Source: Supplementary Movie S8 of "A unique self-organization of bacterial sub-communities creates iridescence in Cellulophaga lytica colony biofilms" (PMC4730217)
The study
The authors examine colony biofilms of the marine bacterium Cellulophaga lytica, some of which show iridescent (angle-dependent structural) colour. They combine optical measurements, electron microscopy, image analysis and light microscopy to look for the physical cause of the colour.

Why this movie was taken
It is one of a set of five comparing living cells in colonies from iridescent and non-iridescent conditions. Here strain CECT 8139 was grown on low nutrient (LN) agar, a condition that gives iridescent colonies, and an iridescent zone was filmed. A 1 cm cube of agar carrying the colony was cut out and inverted on a coverslip. Single panel, greyscale time-lapse phase contrast, 100x oil objective, inverted microscope with automatic focus; no fluorescent marker or dye is described. The legend says 40 s of recording with one photo every three seconds, but the file has 41 frames, so the true frame interval is uncertain. No clock or scale bar is visible in the first and last frames.

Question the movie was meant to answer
How are the cells arranged in this zone of the colony, and do they move, individually or together, over the recording?

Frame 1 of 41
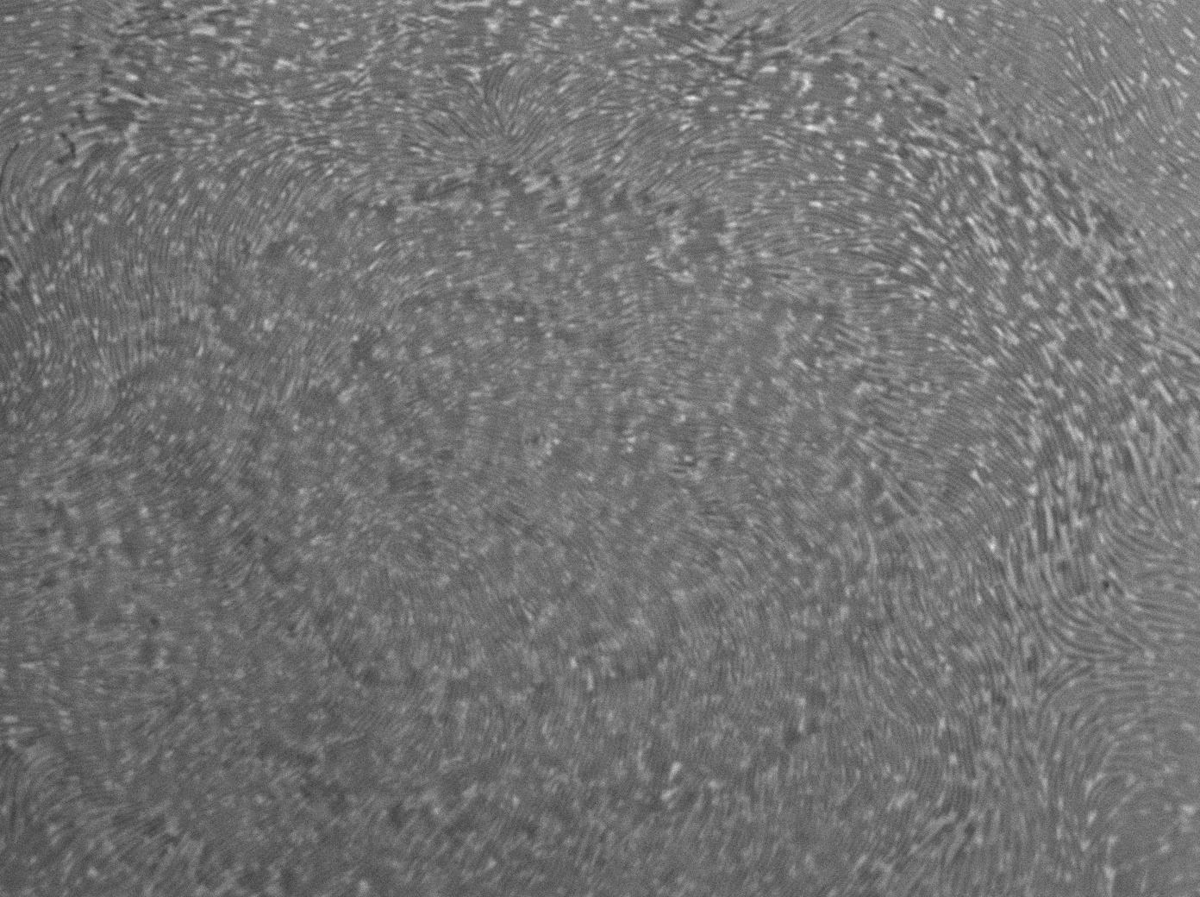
This is a living colony of Cellulophaga lytica, a marine flavobacterium whose slender rods have no flagella but can glide over surfaces. In the related Flavobacterium johnsoniae, a proton-driven motor linked to the type IX secretion system carries adhesins such as SprB along the cell surface, pulling the cell forward; similar machinery probably works here. Crowded rods also align simply because side-by-side packing fits best, and growth and gliding can bend that alignment. Structural colour needs regular spacing at about the wavelength of light, so a colony packed with rods of uniform width could act as a photonic material without pigment. The movie asks whether cells in an iridescent zone are ordered, and whether that order is fixed or moving.

At the start the rods form a confluent sheet, resolved as fine parallel striations with no large cell-free areas. Neighbours share an orientation over many cell widths, but the direction curves between domains, fanning out near the upper edge and meeting in a three-way junction at the lower right, like defects in a liquid crystal. Bright flecks between the rods are probably small packing gaps or cell ends. The blurrier, grainier central area may hold tilted cells or lie slightly out of focus. The curved streams suggest past collective movement, but one frame cannot show whether it continues.

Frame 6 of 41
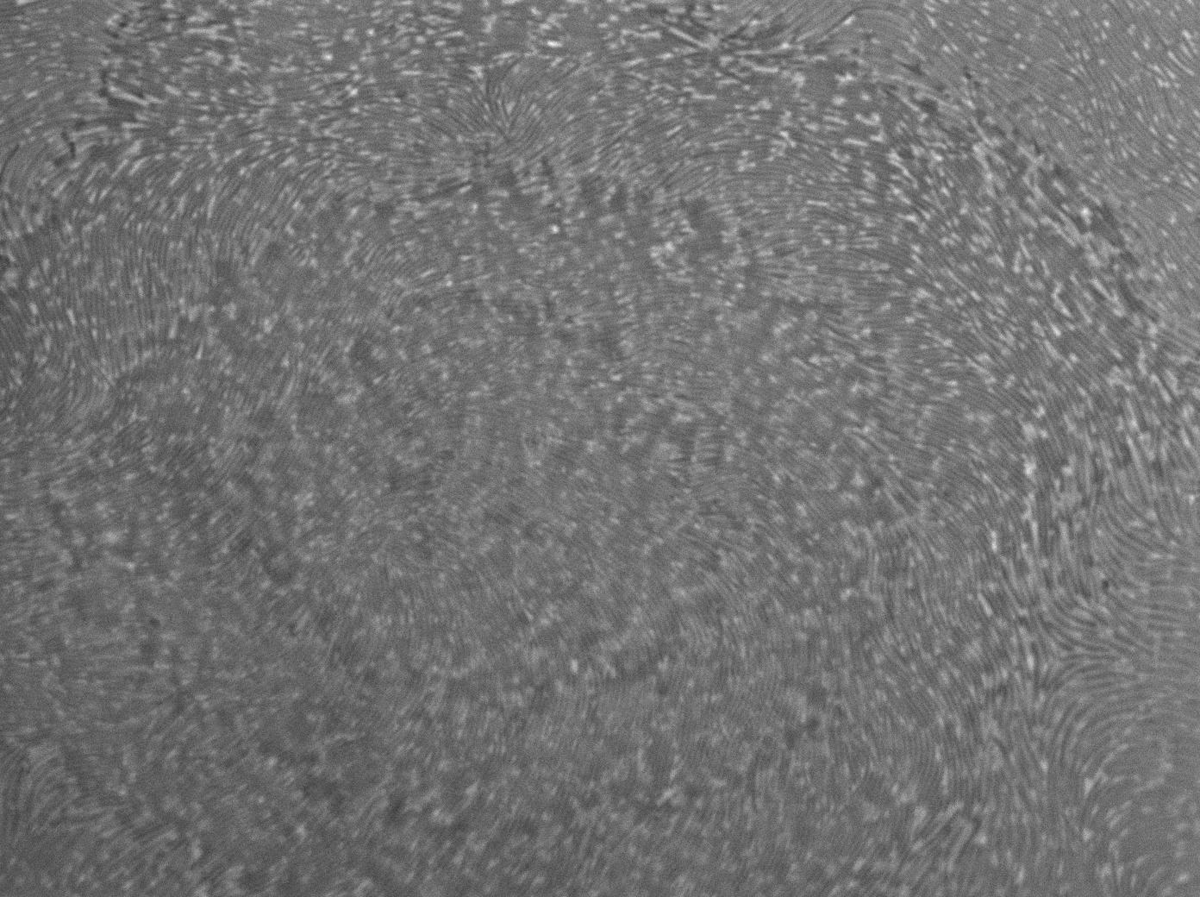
The rods are streaming together through a layout that barely changes. Bright flecks, probably gaps between cell ends, and the striations around them advance along the local rod axis with little sideways motion. Their common direction runs up the right-hand band from beside the three-way junction, over the upper zone and down the opposite flank, so the stream curves around a grainy centre that stays almost still. Below the junction, files turn away from the band into the corner. The fan and the junction keep their place, and neighbouring regions move in different directions, which rules out drift of the whole sample.

Sliding along neighbours' long axes, probably by gliding, explains motion that follows the alignment. Growth would be too slow if frames are only seconds apart. The advance is modest: most moving flecks cover a rod width or less over these frames. A minority move the opposite way, which a passive flow of fluid would not easily produce. The order therefore belongs to the population, with cells passing through it, though these frames do not measure the optical spacing.

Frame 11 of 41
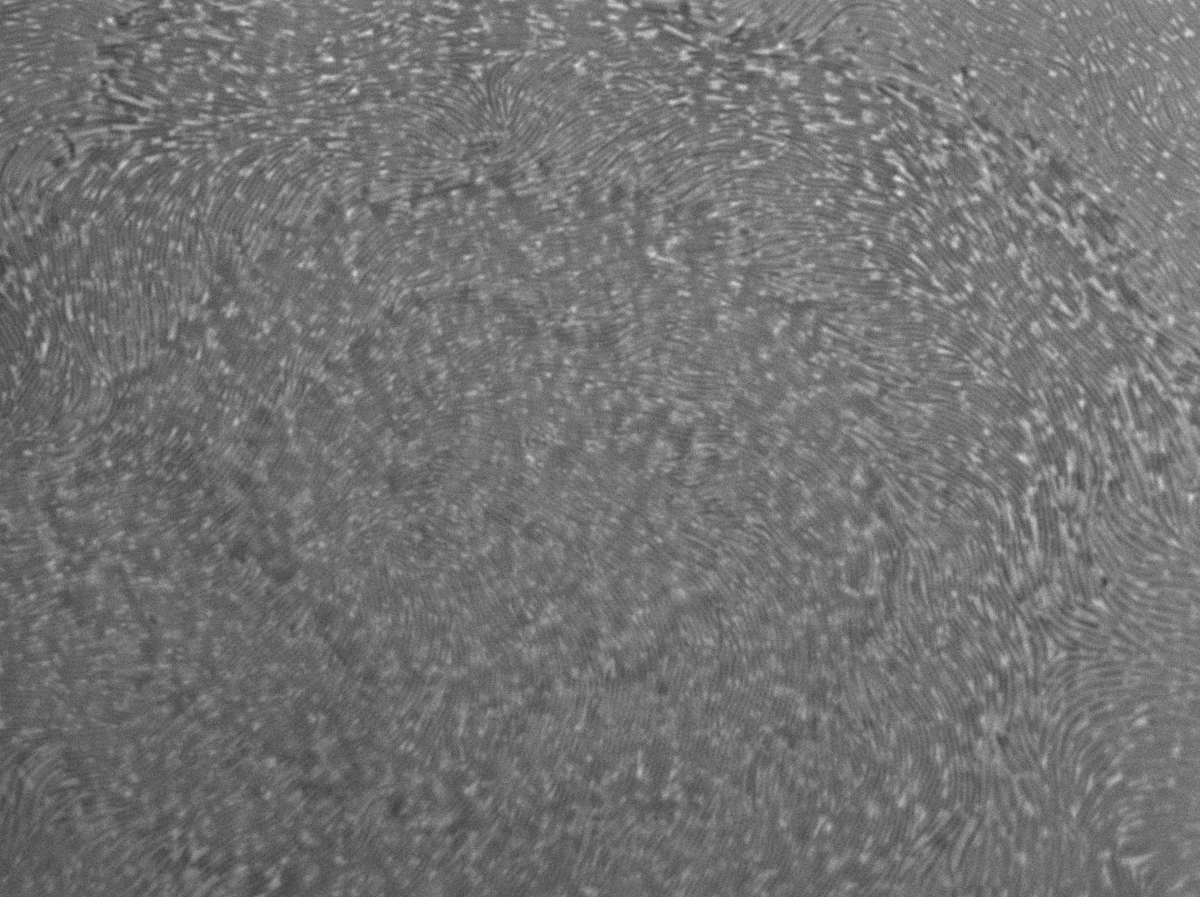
The rods keep streaming along the band and over the upper zone, in the same sense and at about the same pace as before, while the grainy centre stays nearly still. In the right-hand band, flecks advance and regroup step by step, and the upper part of the bright chain on its inner side loosens into scattered rods. Neighbouring files do not all agree: some flecks slip backward against the majority, as expected if each rod glides along its own file. Gliding remains the likely driver.

The three-way junction stays put although files pass on either side of it, some continuing along the band and others turning into the corner. This fits active nematics (aligned, self-driven rods), where three-fold defects lack the self-propulsion of comet-shaped ones (PMC11135144). Where the turning files bend most sharply, below the junction, a comb-like bright gap opens late in the interval, with rods still projecting into it. It is probably a small cell-free space that straight rods cannot fill on a tight bend. Near the upper edge, the fan keeps its place but its rods arch more clearly to either side, although slight refocusing could also sharpen it.

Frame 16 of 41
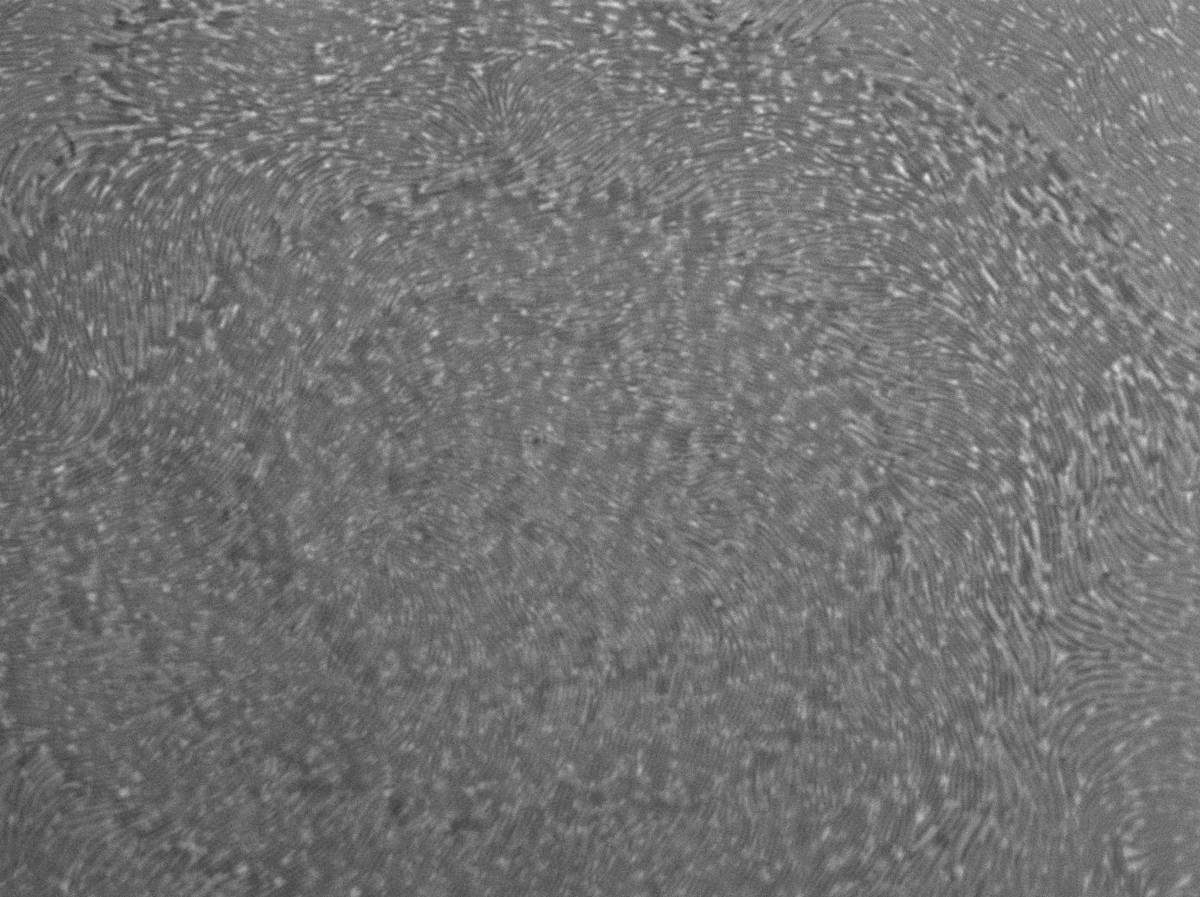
The stream continues past a growing disturbance on the outer border of the right-hand band, where the band meets the smoother corner domain. There, a few bright, coarse, wavy profiles bunch into a tighter cluster that persists over several frames, so it is more than flicker; a second, hooked group forms lower in the same band. Rods may be crowding, bending or tilting out of the sheet as they are carried against differently aligned neighbours, although a small focus change across an uneven layer could also brighten them. Fine flecks in the adjoining corner domain keep advancing beside the cluster.

Below the junction, the comb-like gap stays open on the bend; rods reach into it and by the end have divided it into smaller bright patches. On the band's inner side, rods keep their smooth arcs and the junction stays in place. Gliding, if it is the driver, thus sustains a directed stream through a stable pattern, with disorder most evident near domain borders and on tight bends.

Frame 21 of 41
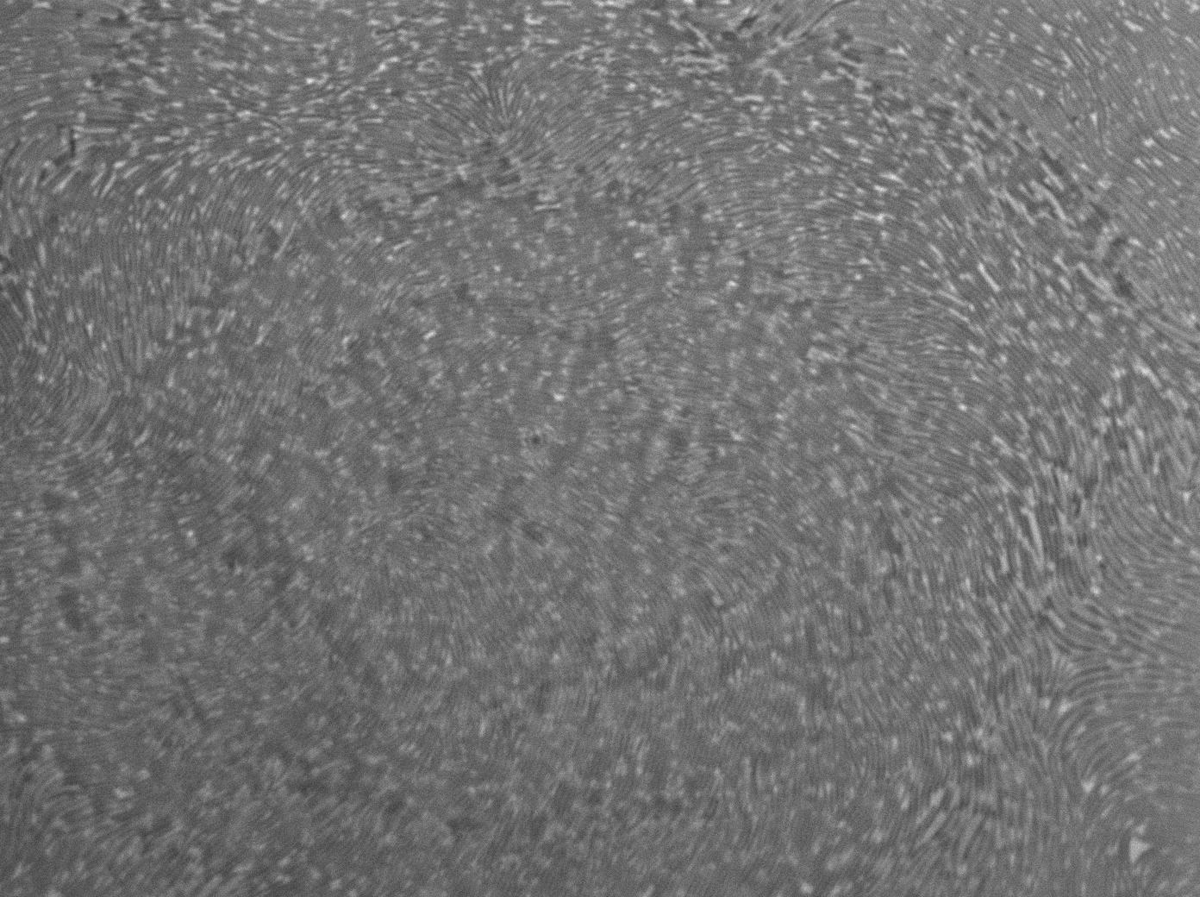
The rods are still streaming past one another, and the gap below the three-way junction now takes a definite form. The patches of the divided gap merge early in the interval into one triangular bright spot that lasts to the current frame. It is probably a cell-free pocket where rods of differing orientation cannot close up, since straight rods cannot fill a sharp change in direction; an upturned cell is less likely but not excluded. Its persistence makes focus flicker a poor explanation. Files around it keep turning away from the band into the corner.

Along the outer border of the right-hand band, the wavy cluster stays in place, but its profiles become less zigzag and more parallel, suggesting partial realignment by neighbours. The lower hooked group also remains, with its members changed. The junction and upper fan hold position and the centre stays nearly still, while the common stream through the band and upper zone continues unchanged. Motion is therefore collective in direction, yet it reshapes faults locally and leaves the wider alignment intact.

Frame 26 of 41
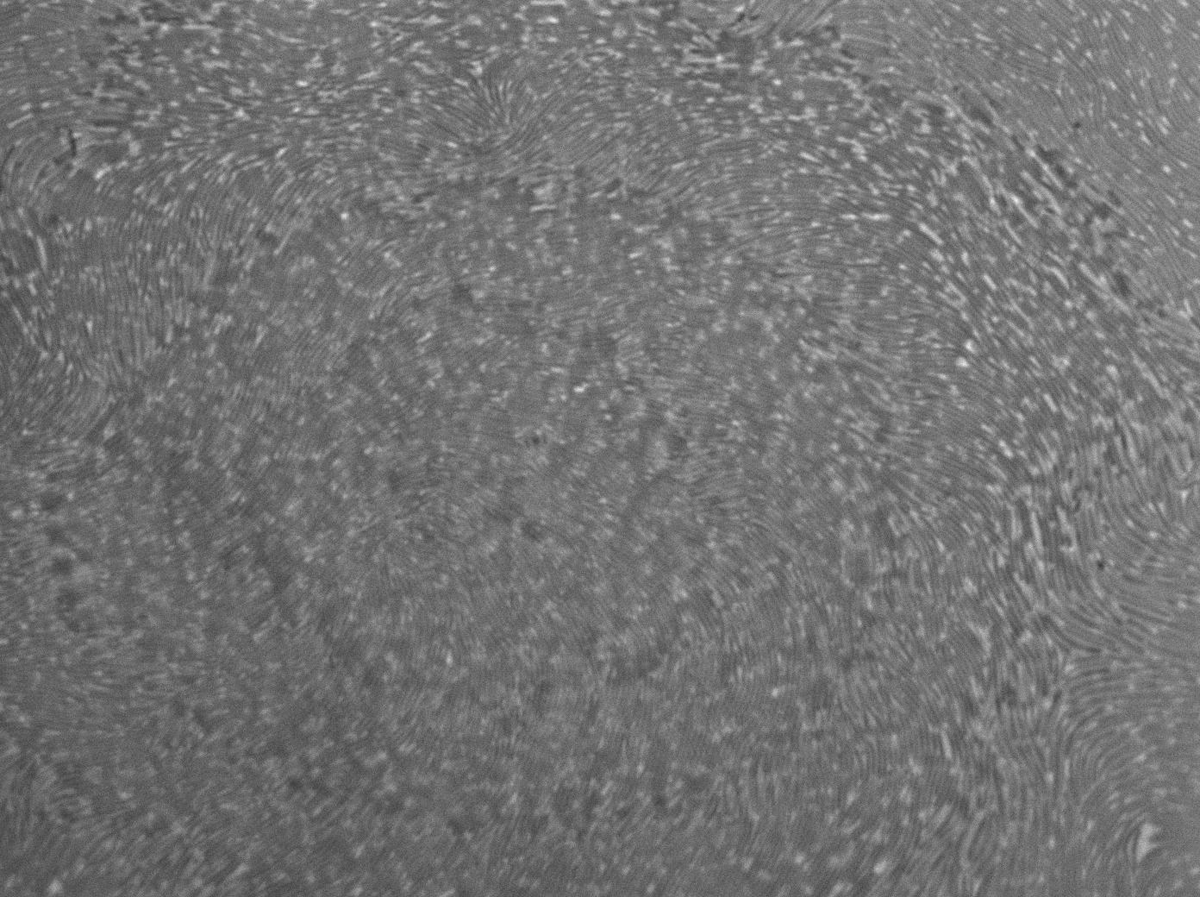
The streaming rods are straightening some of the faults they carried while enlarging another. Along the outer border of the right-hand band, the wavy profiles persist at first, then give way to straighter ones lying mostly along the band. This continues the partial realignment noted earlier, and the hooked group below it also loosens. Probably each gliding rod is steered by its neighbours, so misaligned cells are gradually turned into line, although a slight focus change could exaggerate the effect.

The pocket in the lower-right corner changes from a compact triangle to a curved sliver and then a taller, irregular wedge about half as large again, with rods arching around it. It also shifts slightly in the direction the surrounding files are moving. That favours a gap carried and reshaped by moving cells over a single upturned cell. On the band's inner side, a new bright gap appears late, where the smooth arcs steepen. The junction and upper fan stay put while the stream continues around the still centre.

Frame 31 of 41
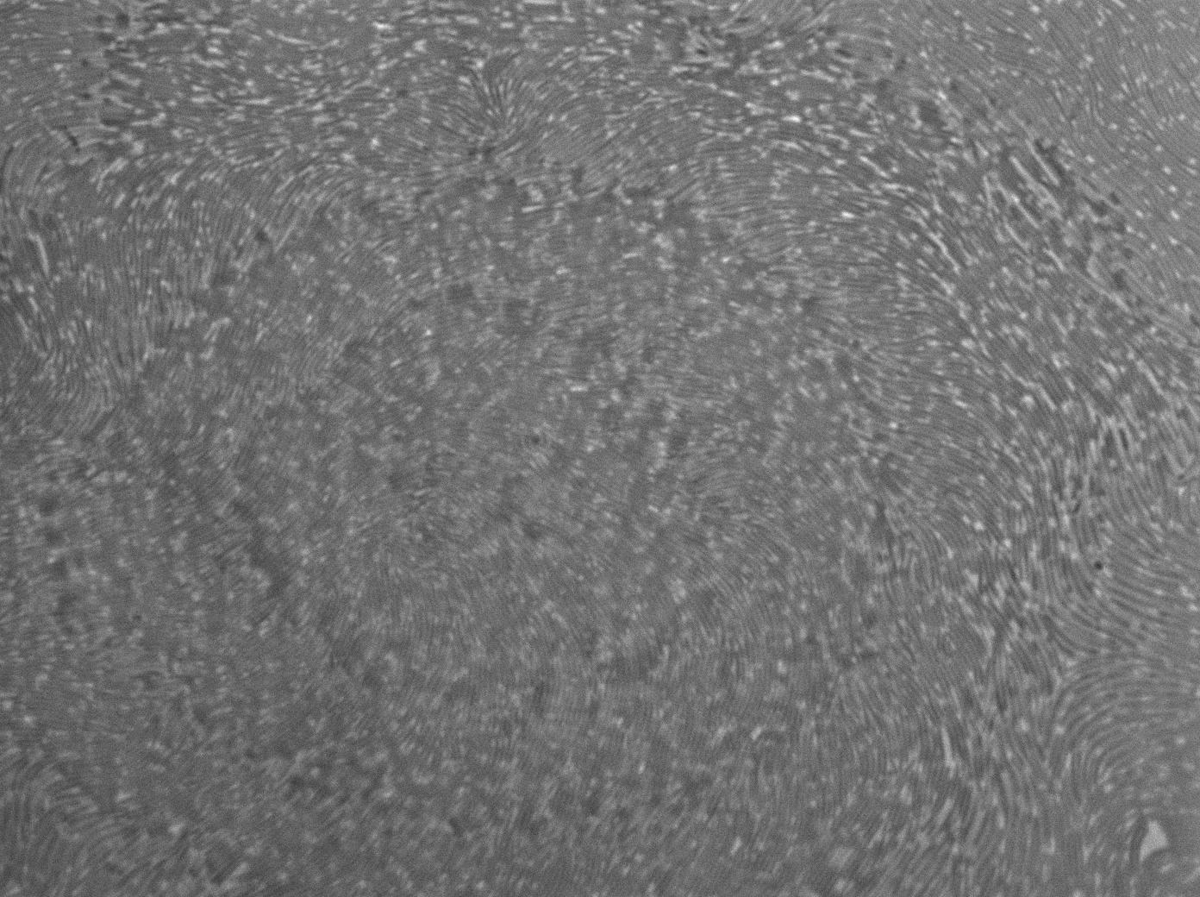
The gliding rods are closing some packing gaps while another grows, so faults differ in lifetime. The gap on the inner side of the right-hand band fades within the first few frames as neighbouring rods restore the smooth arcs. A second bright gap opens further out in the band and is also lost by the end. Both sit where neighbours share a direction, so sliding cells can probably fill them easily.

The lower-right pocket instead enlarges by about a third and becomes a broad triangle with rods arched around it. Files there turn sharply and move outward, so the pocket probably widens as cells leave the bend faster than others can fill it; conflicting orientations would slow closure too. It keeps shifting outward with them.

Along the band's outer border, coarse profiles become more parallel, with wide dark strips between them. Direction there is more uniform, but packing still looks loose or uneven in height, and focus may contribute. The junction and upper fan persist, and the common stream runs on at an unchanged pace around the still centre.

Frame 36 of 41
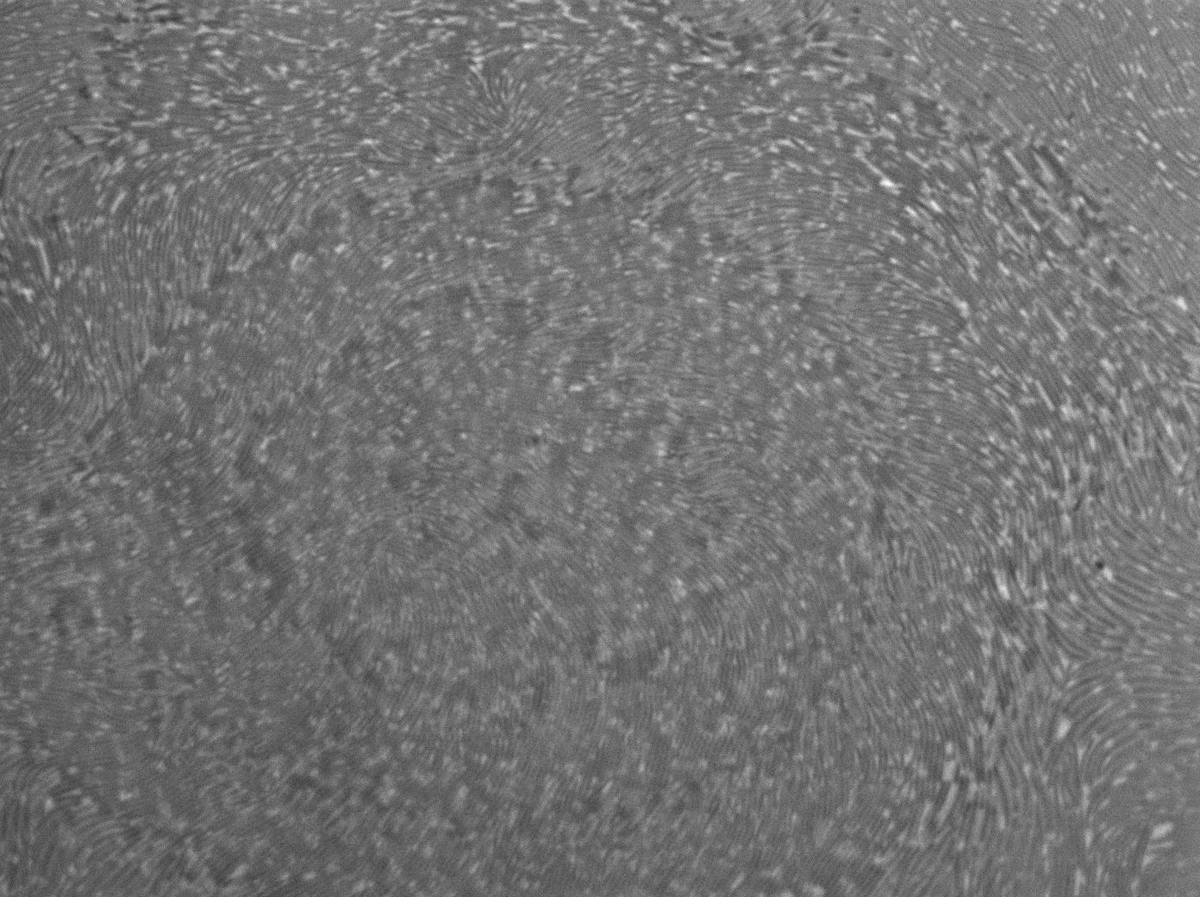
Rods are now breaking into the packing fault that had lasted longest. The lower-right pocket is still a large triangle at first, then becomes notched, and by the end is reduced to short bright slivers separated by darker strips. Probably one or more cells slid in from the side and divided the gap, so conflicting orientations delay closure without preventing it. The remnants continue to move outward with the files that turn into the corner.

Meanwhile, new bright gaps open along the inner side of the right-hand band, beside the smooth arcs, and a small one appears just below the three-way junction, so faults are being replaced as others close. Along the band's outer border, the long parallel profiles break into shorter segments but keep their direction, with dark strips still between them.

The junction, the upper fan and a dark speck near the band hold position, which argues against sample drift. Movement is still a common stream along the rod axes, probably driven by gliding, that bends around the nearly static centre.

